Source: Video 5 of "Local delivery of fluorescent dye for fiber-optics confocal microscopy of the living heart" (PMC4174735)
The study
The authors image isolated, Langendorff-perfused rat hearts (Sprague-Dawley, about 300 g), arrested with a cold high-potassium, low-calcium solution, using a fiber-optics confocal microprobe placed on the heart surface. They compare two ways of supplying fluorescent dye: through the perfusate, as a model of systemic injection, or locally from a foam-agarose carrier fixed around the probe tip.

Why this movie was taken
It is the local-delivery example for the right atrial subepicardial working myocardium (region assigned from the video numbering in the text; the file has no label). The carrier (1% agarose) was loaded with fluorescein sodium (1:1000). Greyscale brightness shows fluorescein, used here to mark extracellular space. Single view, one optical plane about 26 µm deep, field about 186 by 130 µm, acquired at 12 frames per second; no clock is printed. Brightness and contrast were auto-adjusted. The length of the blue scale bar is not given for the video; from the field width it would be about 20 µm.

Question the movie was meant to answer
What tissue structure can be seen in this region when dye is supplied locally, and how clear are the images?

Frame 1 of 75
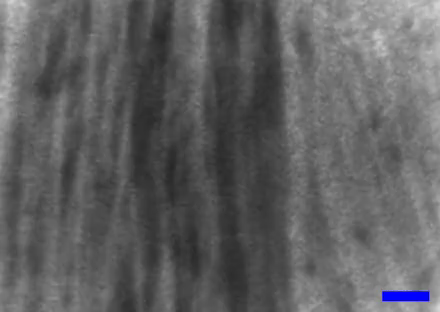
The working muscle of the right atrium is built from long, slender myocytes, joined end to end and packed side by side, with narrow interstitial clefts of fluid, collagen, capillaries and fibroblasts between them. In a beating heart, action potentials pass from cell to cell through gap junctions and calcium release shortens the cells. Here the high-potassium, low-calcium solution holds the membranes depolarised and limits calcium entry, so the muscle should be arrested, though one frame cannot show that.

Fluorescein is a small, charged molecule that enters intact cells poorly. From the agarose carrier it must cross the epicardium and diffuse between the cells, so the experiment tests whether this route outlines the myocytes about 26 µm down.

Dye has already reached this depth: bright clefts separate dark, roughly parallel strips, the clearest about 10–15 µm wide, as expected for atrial myocytes cut lengthwise. Their darkness suggests that their membranes still largely exclude the dye. Intermediate grey strips are probably cells partly outside the optical section, although some dye entry is possible. On one flank the strips give way to diffuse, mottled signal with small dark spots, perhaps dye-filled subepicardial connective tissue containing cells. End-to-end junctions are not resolved, and the adjusted contrast rules out reading brightness as concentration.

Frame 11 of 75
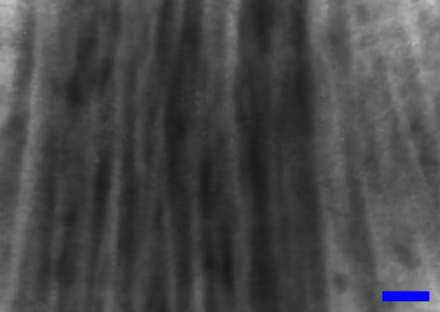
The muscle shows no sign of contracting over these 0.8 s. The myocytes are carried about 13 µm sideways, roughly one cell width, but not smoothly: half of that comes in a single step near 0.4 s, which also takes them about 5 µm along their length, and they otherwise creep by about 1 µm or less in most steps, ending with a small backward shift of 2–3 µm lengthwise. In that step the whole field moves by almost the same amount and the cells change length by only about 1%. A beat would be expected to shorten them by more and then let them relax, so this is probably the arrested atrial wall slipping under the probe.

The slip brings a slightly different, perhaps deeper, plane into view. Fluorescein-filled clefts now trace longer, cleaner lines between darker myocytes, and a further cleft with a dark strip beyond it appears at the bundle's far edge. The clefts also dim by a few percent per frame while the tissue is nearly still, which would fit bleaching of the dye under repeated scanning, although a change of depth or contrast could contribute.

The mottled flank now shows slender dark strips diverging obliquely from the bundle, so my reading of it as connective tissue was too simple: it probably also contains myocytes of a neighbouring bundle, although the thinnest strips could be capillaries carrying dye-free perfusate.

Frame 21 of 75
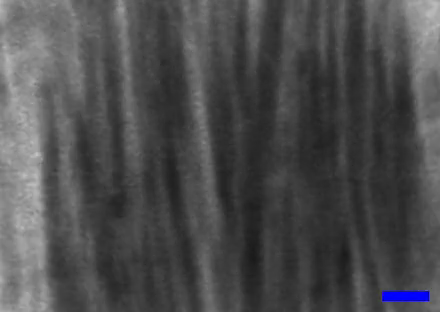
The arrested muscle still shows no beat. After nearly holding still, with about 5–6 µm of creep, it slides sideways again and speeds up, covering roughly 90 µm in half a second, nearly half of it in the last two frames. In the last three frames it also moves about 33 µm along the myocytes' length. The clefts keep about the same spacing and nothing recoils sideways, so the myocytes are being carried along together, probably by stick-slip between probe and heart surface, although a pull from muscle outside the field cannot be excluded. The clefts' growing slant is probably skew from line-by-line scanning during this fast motion, not fibre rotation.

The slide reveals new tissue on the side away from the mottled flank. More myocytes lie nearly parallel there, separated by two long fluorescein-filled clefts, so the bundle continues well beyond the first view. They give way to a broad, bright zone nearly 20 µm wide with few dark cells, probably connective tissue between bundles or nearer the epicardium. Dye from the carrier has therefore filled both narrow clefts and wider interstitial spaces, while most myocytes remain dark.

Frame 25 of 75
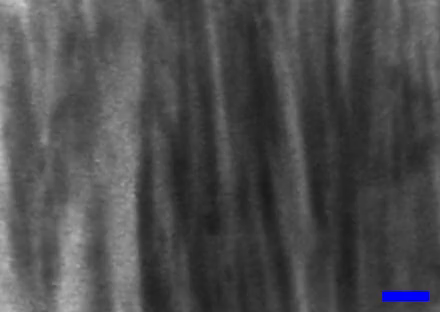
The arrested muscle still travels passively: the myocytes slip sideways about 7 µm, almost stop, then slip about 30 µm more, most of it in the last step. Cleft spacing holds, with no shortening or recoil, so this stop-and-go slide fits stick-slip under the probe better than a beat. The clefts lean most during one slip and then partly straighten, which supports scan skew rather than turning fibres.

The slide uncovers more of the interstitium beside the bundle, and my picture of one broad zone with few cells was too simple. It divides into two fluorescein-filled bands, roughly 10–15 µm wide, around a tapering grey strip, and beyond them lie more grey strips and a darker one of about 9 µm running nearly parallel to the bundle. These are probably myocytes of an adjacent bundle, partly overlain by dye-filled connective tissue, though small vessels could look similar. Their greyness could reflect partial sectioning or some dye entry. Locally supplied dye thus outlines this boundary too, but less crisply than the main bundle.

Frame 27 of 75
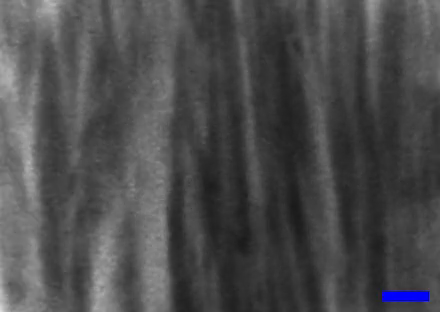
The muscle is still being carried without contracting: over these two frames the myocytes move about 12–13 µm sideways, at a steadier and slower pace than in the last slip, and about 9 µm along their own length. That lengthwise shift deserves a check, since a beat would act in this direction. Landmarks in the main bundle and in its neighbour move by nearly the same amount, so the cells translate together rather than shorten, which fits tissue slipping obliquely under the probe.

The neighbouring bundle is now better resolved. A fluorescein-filled cleft tapers to a faint seam between two strips that look darker than before, as expected where myocytes press closely together. Their darkening favours partial sectioning over dye entry for the earlier greyness, though contrast adjustment could contribute. Beyond the outer strip, roughly 10 µm wide, lies more bright, mottled interstitium with faint fine lines, possibly collagen, suggesting that dye-filled connective tissue flanks this thin bundle on both sides.

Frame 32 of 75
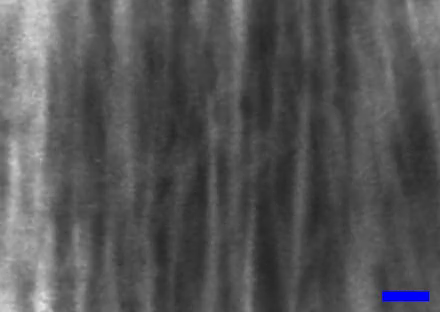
The muscle remains arrested and is carried along passively: over about 0.4 s the myocytes move some 85–95 µm sideways in uneven steps, while also shifting tens of µm along their length. Early in this interval, landmarks in the main and neighbouring bundles move lengthwise together, and neither bundle visibly shortens or recoils, which again fits slippage under the probe.

The travel corrects my reading of the thin neighbouring bundle as flanked by connective tissue on its far side. That tissue contains many more grey to dark strips, mostly about 7–17 µm apart and separated by narrow fluorescein-filled clefts. They are probably further atrial myocytes running nearly parallel, though the thinnest could be tapering cell ends or capillaries. Only beyond them does another broad, bright zone, probably interstitium, appear. Local dye thus outlines successive muscle layers, but blurred cell borders here suggest oblique sectioning, motion or scattered light.

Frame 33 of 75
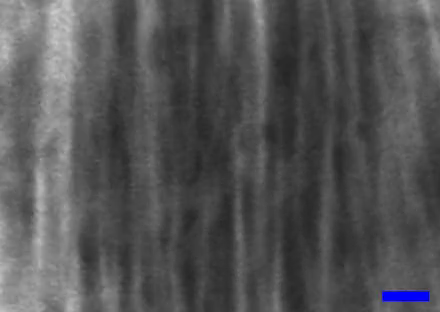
The arrested muscle slides on obliquely: in this single step (about 0.08 s) the myocytes move about 11 µm sideways and a similar distance along their length. Clefts across the whole field and landmarks within the layer, such as where two clefts join beside a cell, shift by nearly the same amount. The cells therefore keep their spacing and show no shortening, again pointing to slip under the probe, now slower sideways than the average over the previous interval.

The newly exposed edge qualifies my reading of the last bright zone as broad interstitium. It is mostly a fluorescein-filled band about 13–15 µm wide, with a grey strip roughly 10–12 µm wide beyond it and more bright tissue further out. The strip is probably another myocyte partly outside the optical section, since it fades into bright tissue toward one end, but a small vessel is possible. The cleft junctions keep their form as they move, so they are probably real interstitial connections rather than motion blur.

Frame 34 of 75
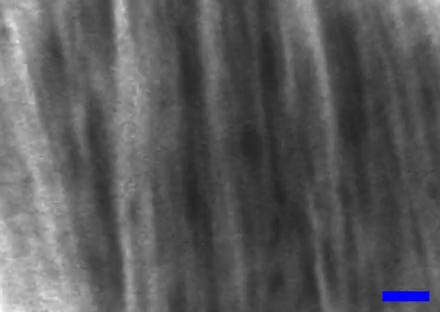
The arrested muscle now slips abruptly: in one step the myocytes travel roughly 30–32 µm sideways, about three times the previous step, and about 26 µm along their length, twice the previous step. A cleft ending and a branching cleft inside the layer, and the forked bright band at its edge, all make nearly the same lengthwise shift, so the cells are still carried together rather than shortening. The added slant of the clefts is again best explained by scan skew.

The slide corrects my reading of the outer grey strip as a single myocyte. It resolves into at least two darker strips around a short fluorescein-filled cleft, and this small group narrows from about 35 µm to 12 µm as a bright, mottled wedge widens beside it. Skew should tilt neighbours alike, so this convergence is probably real: a myocyte bundle at a slightly different angle, tapering or leaving the optical plane into dye-filled connective tissue.

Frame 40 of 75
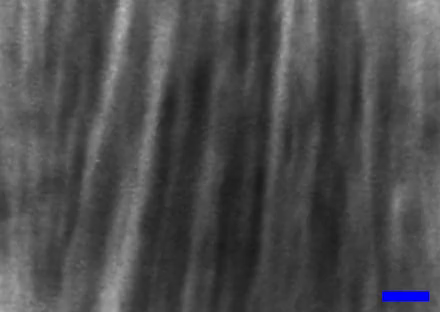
The muscle stops slipping sideways and then reverses, the first clear sideways return in this movie. The myocytes move about 50 µm further sideways in two steps, then hold that position for about 0.25 s while moving about 13 µm along their length, with no clear shortening. In the last step they jump back about 54 µm, toward the original bundle, but they also go about 36 µm onward in the lengthwise direction they were already taking. The tissue therefore does not retrace its path, so one-way slip is too simple, and a stretched wall springing straight back would not explain it by itself; a shift of the probe, perhaps with some elastic recoil, or a pull from outside the field is also possible. The clefts now lean the opposite way, by roughly 9°, which could be scan skew from the reversed motion or a real turn of the wall relative to the probe.

During the hold, the clefts still converge around the fluorescein-filled wedge, supporting a real difference in myocyte angle. Beyond them lies a bright, mottled zone up to about 50 µm wide, sharply bordered by darker strips, probably dye-rich connective tissue; a small dark spot at its edge could be a fibroblast or capillary.

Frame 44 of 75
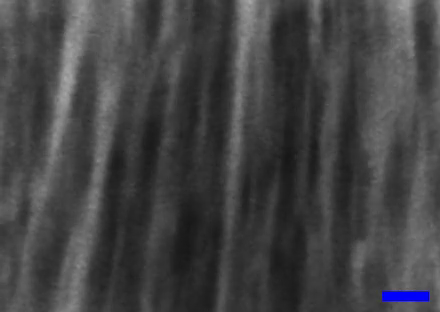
The sideways return continues, then runs down: the myocytes move another 19 µm or so toward the original bundle and about 22 µm along their length, still onward in the earlier lengthwise direction, and then stay nearly still for the last two frames (about 0.17 s). Landmarks on both sides of the layer make nearly the same lengthwise shift, so no shortening is visible. The slowing fits relaxation of a stretched atrial wall or a probe coming to rest; the oblique path favours at least some probe movement. The pause alone is too short to rule out beating.

With the tissue still, the clefts keep their new lean almost unchanged, so it is not mainly scan skew: the wall has probably turned by several degrees relative to the probe. Two broad fluorescein-filled clefts also run about 7° off the central one, so neighbouring myocyte groups probably differ in orientation as well. On the bundle's other side, a bright wedge about 20 µm wide narrows between dark strips, probably dye-filled connective tissue where bundles separate. Cell outlines remain soft even at rest, pointing to depth or oblique sectioning as well as motion.

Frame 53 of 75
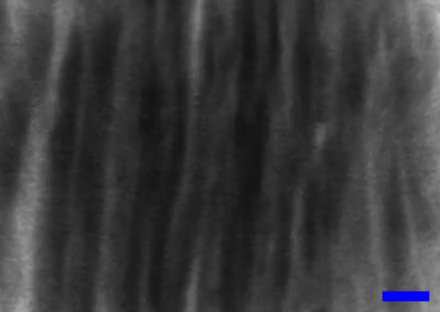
The muscle stays arrested: the myocytes hold position for another 0.5 s, then slide again, this time mainly along their own length. With the earlier pause, the still period reaches about 0.67 s, longer than several beats of a warm, normally beating isolated rat heart. The cells drift by no more than about 2 µm in that time, with no pulse of shortening, so it now strengthens the case for arrest, though a cold heart could beat slowly.

The slide then builds over three frames to about 50 µm lengthwise and 17 µm sideways, and it reverses the lengthwise direction of all the large earlier slips. A bright interstitial spot, the wide fluorescein-filled cleft and dark patches within the bundle move together by roughly these amounts, so even along the contraction axis the cells appear to translate rather than shorten. The change of direction after a complete rest makes a probe shift as likely as renewed slip.

The slide reveals the bundle farther along its length. At its flank, two thin clefts diverge around a dark strip roughly 10 µm wide, probably a tapering myocyte, and tilt opposite to the main clefts by about 15° overall. Shared motion skew should not create such fanning, so the myocyte groups probably do spread in orientation, with dye-filled interstitium between them.

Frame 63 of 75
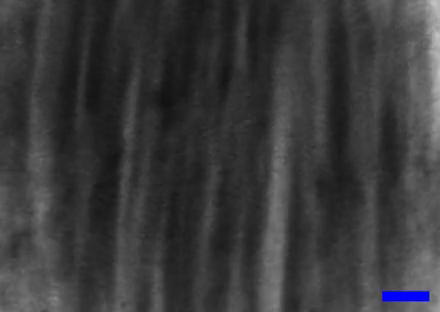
The muscle is still dragged without a clear contraction, and the run along the fibre axis continues in its new direction and brakes: the myocytes move almost 50 µm lengthwise in the first two frames and some 25 µm over the next three. They then hold for about 0.25 s, creeping back only 2–4 µm, too little and too slow to suggest a beat; elastic settling of the stretched wall or probe relaxation is likelier. In the second-last step the tissue jumps about 23–29 µm sideways, opposite to the long first slide and in the direction of the earlier return, and in the last it moves about 10 µm lengthwise. The unequal sideways shift across the bundle means the jump is not perfectly rigid, perhaps from a depth change, scan distortion or slight stretch.

Farther along the bundle, dark myocytes on one flank grade into bright, mottled tissue, probably dye-filled connective tissue entering the optical plane. After the slip, a fluorescein-filled cleft about 9 µm wide stands out more strongly, also suggesting altered depth. Elsewhere two clefts flank a strip under 10 µm wide, probably a thin or tapering myocyte. Local dye still outlines cell groups better than individual cell ends.

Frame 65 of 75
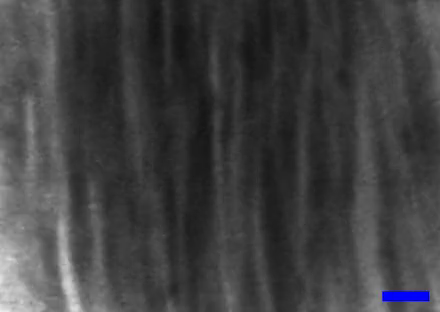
The arrested muscle goes on slipping, and most of the slip falls in the last step: the myocytes first move about 3 µm sideways and 13 µm lengthwise, then jump about 36 µm sideways and another 9 µm lengthwise. The jump runs opposite to the last large sideways slip, back in the direction of the long first slide, so the pull on the tissue or the probe's motion has changed direction again. Spacing between the wide fluorescein-filled cleft and the neighbouring paired clefts changes by only a few percent, so the cells again travel together without visible shortening. The clefts now bend most at one end, as expected if the slide accelerated during the scan, but differences in lean across the bundle could still reflect myocyte orientation.

The jump brings in a bright, dye-rich zone beside the bundle, probably connective tissue, edged by a sharp cleft about 5 µm wide. Between this cleft and a shorter one lies a dark strip about 7–8 µm wide, most of which was outside the field one step earlier. It shows that the flank is not all connective tissue: it probably includes thin or tapering myocytes.

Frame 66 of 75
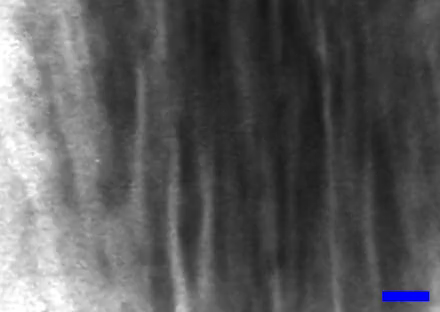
The arrested muscle's slip is still gathering speed: in about 0.08 s the myocytes jump roughly 46 µm sideways, in the same direction as the previous jump but farther, and about 12 µm along their length. The upper ends of two short clefts beside the bundle and the paired clefts deep inside it all shift almost equally, so the cells are again carried together without shortening.

The slide shows that the dye-rich zone at the bundle's edge is not simply connective tissue, as I had proposed. A dark strip lies within it along a short fluorescein-filled cleft, narrowing from about 18 to 10 µm before merging into mottled tissue. This is probably a myocyte, or a pair, tapering or leaving the optical plane. Beyond lies a bright band nearly 20 µm wide, then a slanting grey strip about 6–7 µm wide, perhaps a thin myocyte or a capillary, and finally very bright tissue, probably dye-rich connective tissue, though nearness to the epicardium could also contribute.

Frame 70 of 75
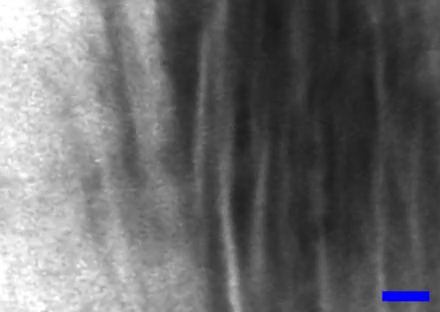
The arrested muscle brakes: after the 46 µm jump, the myocytes move only about 9, 5, 7 and then 2–3 µm sideways per step, or 20–25 µm in all, and 12–15 µm along their length. Cleft ends beside and within the bundle shift lengthwise by similar amounts, and the clefts keep nearly the same spacing, so no shortening is visible. Rising elastic tension in the dragged atrial wall or a slowing probe could explain the braking.

At this slower pace, the slanting strip at the bundle's edge looks darker and about 8–10 µm wide, and still leans about 14° away from the neighbouring short cleft, so scan skew is an unlikely cause. It fades at one end into bright tissue, which fits a thin myocyte leaving the optical plane, though a capillary remains possible. Beyond it, fluorescein fills a zone at least 40 µm wide with few dark strips, probably connective tissue bordering the bundle, or a plane nearer the epicardium. The fine grain in that zone does not clearly travel with the sliding tissue, so it says little about cells or collagen there.

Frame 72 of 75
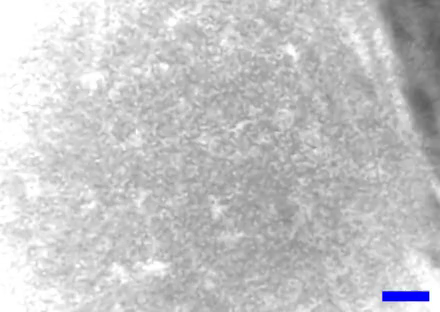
The braked muscle breaks loose again: the myocytes slide about 15–22 µm sideways in the first step, still carried together with no clear shortening, and almost leave the field in the second. If the remaining grey tissue is the edge of the same bundle, that last jump is at least 75 µm, the largest so far. Stored tension released by a slip, or a probe displacement, would explain this better than a beat.

A fluorescein-rich layer about 150 µm across now replaces the muscle, with a sharp oblique border and no resolved myocytes. It is probably epicardial or subepicardial connective tissue, where dye from the carrier arrives first. Its fine grain hardly shifts while the muscle border crosses most of the field, so the grain probably belongs to the fiber bundle, or to material moving with the probe, and is not evidence of collagen or small cells. The slanting strip is no longer clear and the remaining muscle looks greyer, strengthening the idea of a shallower plane. Dye-filled fluid or agarose under a partly lifted probe remains possible.

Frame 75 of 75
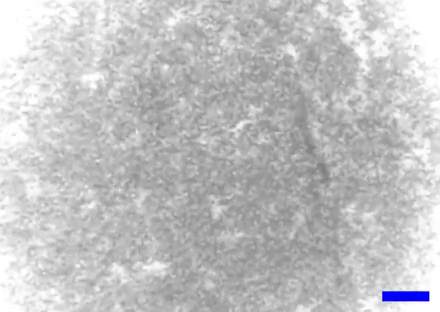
The arrested muscle has slid out of view, leaving the probe over a fluorescein-rich space with almost no resolved cells. One faint dark strip, roughly 5–8 µm wide, crosses it in the direction the muscle left, moving about 45 µm and then 20 µm sideways, with a smaller lengthwise shift of about 10 and then 6 µm; a still fainter strip follows it at a similar pace. The slip is therefore slowing again, and the first strip straightens as it slows, as scan skew predicts. The strips could be thin myocytes, capillaries or folds of connective tissue.

The fine mottling stays fixed while the strips pass, confirming that the grain belongs to the fiber bundle or to material moving with the probe. The bright layer may be dye-filled connective tissue, or fluid or carrier gel between probe and heart. No beat has been evident in about 6 s; local dye outlined atrial myocytes well, but here its abundance probably hides structure.

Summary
Right atrial working muscle consists of long myocytes coupled end to end, gathered in bundles with fluid and connective tissue between them. Fluorescein diffusing from the carrier fills this extracellular space, while most myocytes stay dark, probably because their membranes exclude it. Clefts were already outlined at 0 s. The high-potassium, low-calcium solution should arrest the muscle, and no shortening–relaxation cycle was evident over about 6.2 s. At about 3.4–4.1 s the tissue stayed within about 2 µm and changed length by no more than about 1.4%. It otherwise moved passively. It slid sideways in steps to about 3.2 s, some 350 µm in all, with nearly 200 µm along the fibres, exposing successive bundles and dye-rich bands. It then went back about 70 µm sideways while still moving onward lengthwise, and turned several degrees relative to the probe. At about 4.2–4.8 s it ran back about 125 µm along the fibre axis, jumped sideways one way near 5.1 s, then the other way from about 5.3 s. By 5.9–6.2 s the muscle had left view, replaced by a bright, nearly structureless layer. Such a wandering path suggests probe movement, stick-slip and perhaps elastic recoil together, but the movie cannot separate tissue movement from probe movement.

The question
Partly answered. Locally supplied fluorescein shows the main tissue architecture: dark, elongated myocytes or small cell groups, often about 7–15 µm wide, narrow clefts, bundles at slightly different angles, and broader interstitial zones. This aligned, striated interstitium is the pattern reported as typical of atrial working muscle, unlike the irregular network of nodal tissue (PMC4725960). Frames 27, 40 and 65 show it best; frame 1 shows a softer version beside mottled tissue. Clarity is good for lateral borders and bundle layout, but poor for cell ends, intercalated discs, and telling thin myocytes from capillaries. Motion, oblique sectioning and depth changes soften borders, and abundant dye probably hides structure in frames 72–75, where the fine grain is fixed to the probe rather than tissue. The signal falls by 2–4% per frame at rest and tends to recover as fresh tissue slides in, which fits bleaching under the scan, so part of the brightness at the incoming edge may be unbleached dye. This and auto-adjusted contrast prevent measuring dye concentration. Other movies of the study carry no delivery label here, so the two routes cannot be compared fairly.

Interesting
1. Neighbouring myocyte groups fan apart by roughly 7–15°, with dye-filled wedges between them (frames 11, 44 and 53). This could mark bundles separating or interweaving, which might steer conduction. I am fairly confident, because the fan is present while the tissue is nearly still. Stationary image stacks with membrane and collagen labels, followed by optical mapping, could test it.

2. The myocytes show no regular cross-striping near 2 µm, the tubule spacing of rat ventricle, even during the still periods. In isolated rat right atrial cells only about 2% had organised tubules and about 59% disorganised ones (PMC4689179), so this could be real. But a carrier-type probe resolves about 1.4 µm laterally in a 7 µm section (PMC4725960), so blur could also hide it. Confidence is low. A membrane dye in motionless tissue, with ventricle imaged identically, would test it.

3. At frame 40 the tissue went back about 54 µm sideways yet continued about 36 µm lengthwise, and the clefts turned by about 9° and kept that lean at rest. A stretched wall springing back along its own path would not do this, so a probe shift or twist probably contributes. I am confident of the reversal, but not of its cause. Tracking probe and epicardial markers separately, while recording contact force and the electrocardiogram, would distinguish recoil, probe displacement and a beat.

